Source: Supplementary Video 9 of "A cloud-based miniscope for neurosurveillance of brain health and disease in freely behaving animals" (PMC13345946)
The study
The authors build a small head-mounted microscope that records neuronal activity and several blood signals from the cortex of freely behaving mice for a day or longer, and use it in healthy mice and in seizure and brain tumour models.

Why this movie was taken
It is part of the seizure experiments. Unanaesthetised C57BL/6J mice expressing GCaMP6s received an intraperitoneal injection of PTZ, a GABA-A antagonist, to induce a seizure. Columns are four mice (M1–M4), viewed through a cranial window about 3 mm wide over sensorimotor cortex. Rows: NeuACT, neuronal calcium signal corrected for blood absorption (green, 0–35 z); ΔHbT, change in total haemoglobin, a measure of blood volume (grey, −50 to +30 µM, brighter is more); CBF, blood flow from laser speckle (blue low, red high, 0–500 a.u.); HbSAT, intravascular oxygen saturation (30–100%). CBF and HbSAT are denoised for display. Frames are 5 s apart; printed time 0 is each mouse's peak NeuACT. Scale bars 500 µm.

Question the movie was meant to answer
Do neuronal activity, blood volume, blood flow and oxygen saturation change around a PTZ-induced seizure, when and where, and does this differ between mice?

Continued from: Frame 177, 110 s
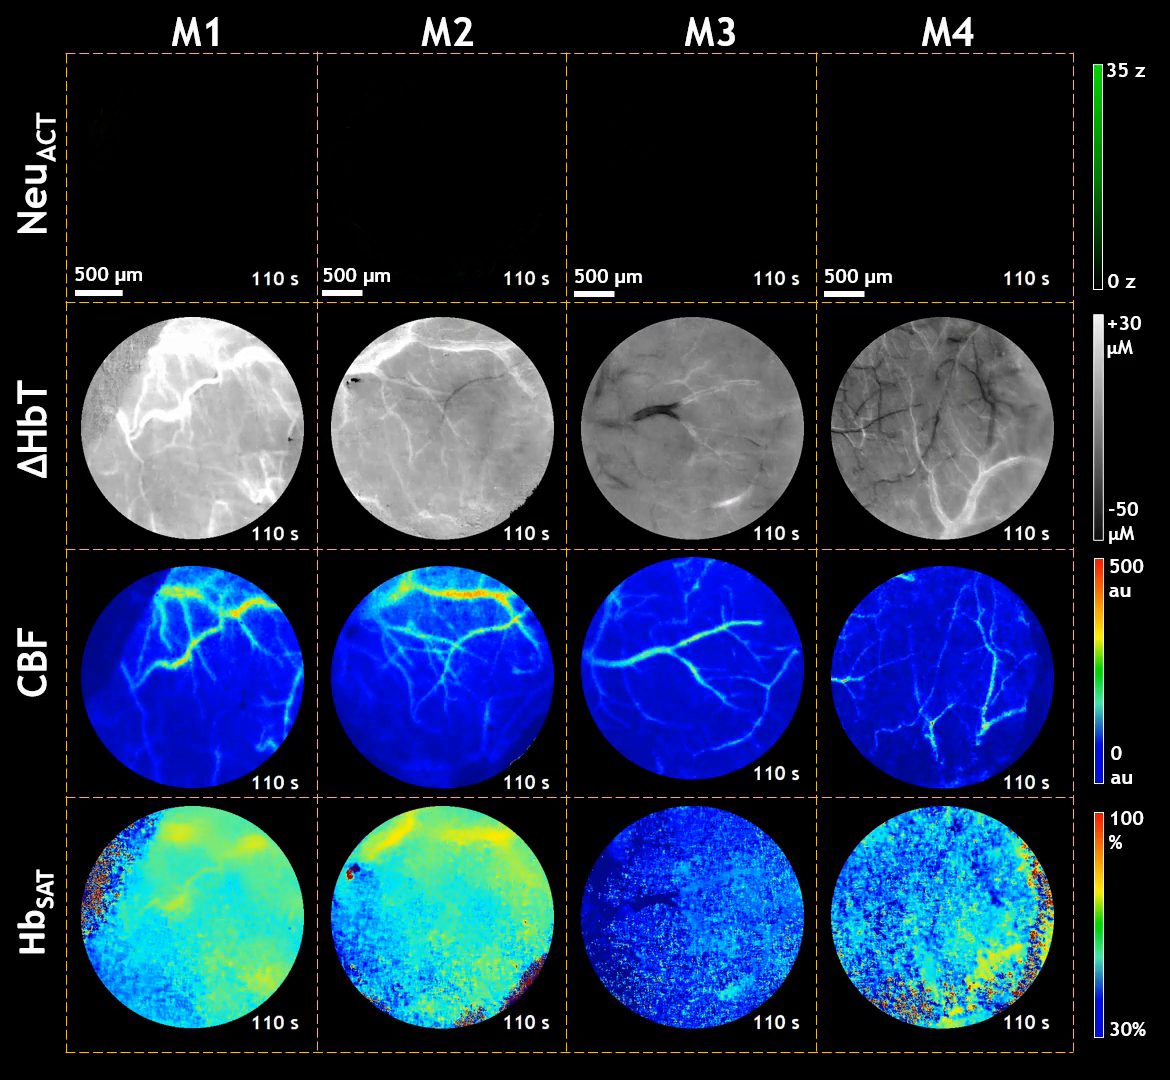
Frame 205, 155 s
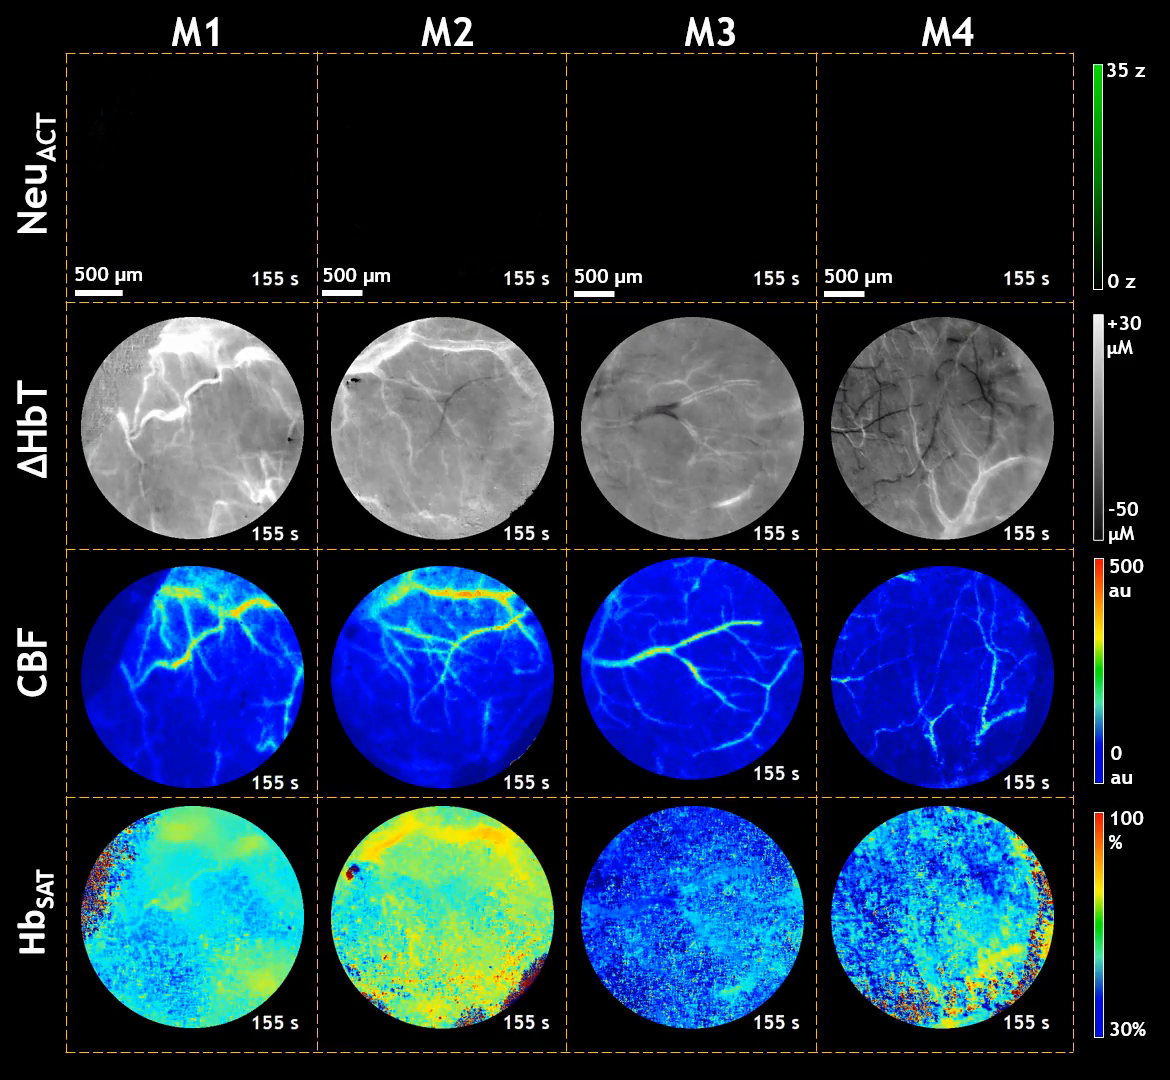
With neurons still silent in all four cortices, oxygen now depends on how well each vascular bed regains its supply. M2 moves into surplus: HbSAT climbs to about 60-70% across most of the window by 155 s while blood volume slips and pial flow strengthens slightly, fitting good delivery to tissue with low demand.

M1's dilation recedes: tissue and pial vessels lose haemoglobin, one patch of tissue falling below its reference volume, and HbSAT evens out near 55% as the affected side gains and the central cortex slips.

M3's HbSAT steps up from about 43% to 47% at 115 s, together with a rise in flow, so better delivery brings some oxygen back. It then stays near 46%, well below its preictal level, although flow in its artery has returned to roughly that of quiet preictal cortex. Its main vein's trunk begins to refill and its very low reading eases. Poorly oxygenated inflow remains plausible but untested.

M4 stays depleted, with HbSAT in the upper 40s on one side and about 51% overall, supporting prolonged postictal constriction. Its diffuse CBF rise at 140-145 s reverses by 150 s without refilling or a clear oxygen gain, so movement is likelier than reperfusion.

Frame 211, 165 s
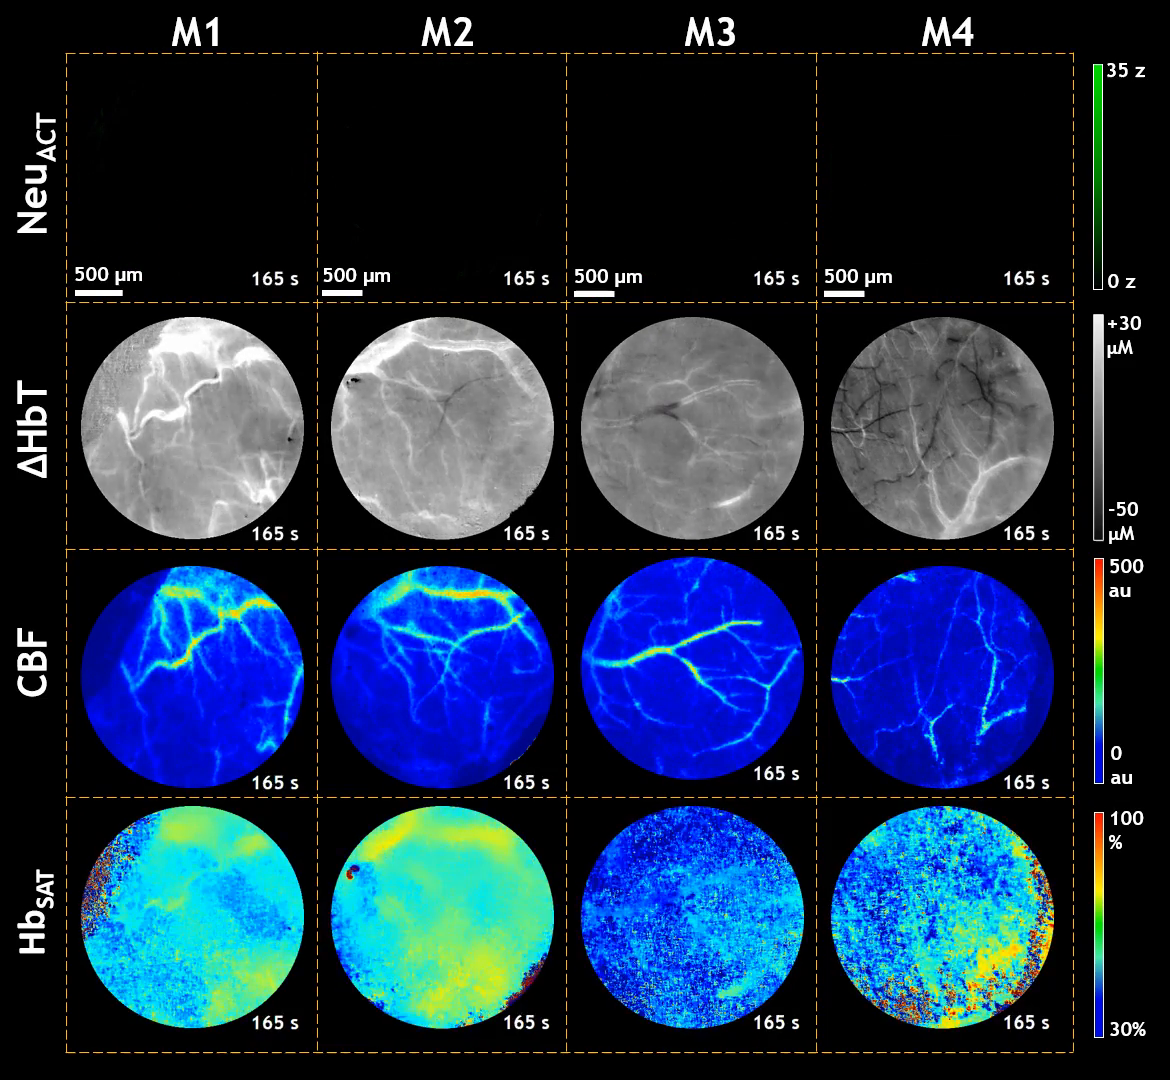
M2's oxygen surplus starts to recede because delivery falls. By 160 s flow has dropped in its marginal vessel, pial branches and the tissue between them, and HbSAT follows, from about 66% to 61% by 165 s, with one side near 54%. Blood volume hardly changes and its neurons stay silent, so neither renewed firing nor marked emptying explains this. Arterioles regaining tone or a small systemic drop in pressure are likelier, although the abrupt loss of speckle in the HbSAT map suggests part of the fall is a measurement change.

M1 changes little. The patch of tissue that lost haemoglobin stays depleted and slips only slightly, to about 51%, while pial flow holds. That suggests local constriction in smaller vessels, still without any visible neuronal cause.

M3 stays hypoxic at about 46% although its vessels keep flowing and its vein's trunk continues to refill. M4 remains depleted and poorly perfused, near 52%; its slight, patchy oxygen gain is too small to call recovery.

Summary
PTZ blocks GABA-A inhibition, so cortical excitation escalates, and neurovascular coupling must meet the demand. From -180 to -40 s, neurons showed only weak, transient activity while vessels fluctuated, sometimes without it. Window-wide discharge then began abruptly in M4 (-35 to -30 s), M3 (-25 s), M1 (-20 s) and M2 (-15 s). Blood volume and flow were first high, with oxygen rising or holding over much of the window, fitting functional hyperaemia. Between -25 and -10 s a zone of blood loss entered each window from the same side and crossed it at about 6-9 mm/min while most neurons kept firing; it was deepest in M1 and M2, and M2's failure was nearly global by 5 s. Firing faded by about 40 s in M4, 50 s in M1, 65 s in M3 and 75 s in M2, generally first on the side depleted first. Recovery then diverged: at 165 s M2 was best oxygenated (about 61%), M1 intermediate (55%), M4 depleted and patchy (53%), and M3 lowest (46%).

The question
Yes, all four signals change around the seizure, and the mice differ. The movie shows this clearly as description: quiet cortex at -180 s, M4's activity with hyperaemia at -30 s, sectoral blood loss and desaturation in M1 and M2 at -5 s, staggered ending at 40 s, and divergent vascular states with silent neurons at 165 s. Neuronal ignition is broad and nearly synchronous, whereas vascular failure travels.
It answers only partly why. There is no saline control, EEG, breathing or blood pressure record. Injection time is not shown, 5 s sampling hides fast spread, NeuACT nears its ceiling in M1 and M3 and is cut off below 0 z, and movement can raise CBF. Four mice cannot establish typical variation.

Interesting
1. The depletion front is stereotyped: same side and direction in all four mice, and again in spontaneous seizures of M1 and M2 in the study's companion movie, so acute PTZ action on blood pressure or breathing alone is unlikely to produce it. Firing tends to end in the same order, and in M4 peak calcium crosses with the front. Spreading depolarization fits the speed (3-9 mm/min) and accompanies PTZ seizures in rats [PMC13607438]; travelling constriction is the alternative. The front is fairly certain, the mechanism not. Test with faster, unsaturated calcium imaging, DC-coupled electrodes, and two-photon measurement of arteriole and pericyte diameter.

2. Hypoxia outlasts firing. M3 stays in the low-to-mid 40s even after flow in its artery returns to roughly quiet preictal levels; M4 reoxygenates, then its finer branches empty while its largest vessels stay full. M4 fits delayed postictal constriction, known in awake mice [PMC7566700]; M3 might combine reduced delivery with poorly oxygenated inflow. I am confident of the dissociation, less of the causes. Test with COX-2 or L-type calcium channel blockers, plus pulse oximetry and blood pressure.

3. From about -115 to -45 s M1 stays low in flow, volume and oxygen but refills briefly at -85, -70 and -55 s, mostly without matching NeuACT. This could be preictal vasomotion or constriction, a systemic PTZ effect, or a fall in firing hidden below 0 z; with one mouse, confidence is low. Test with saline and subconvulsive PTZ, systemic monitoring, and both hemispheres imaged.

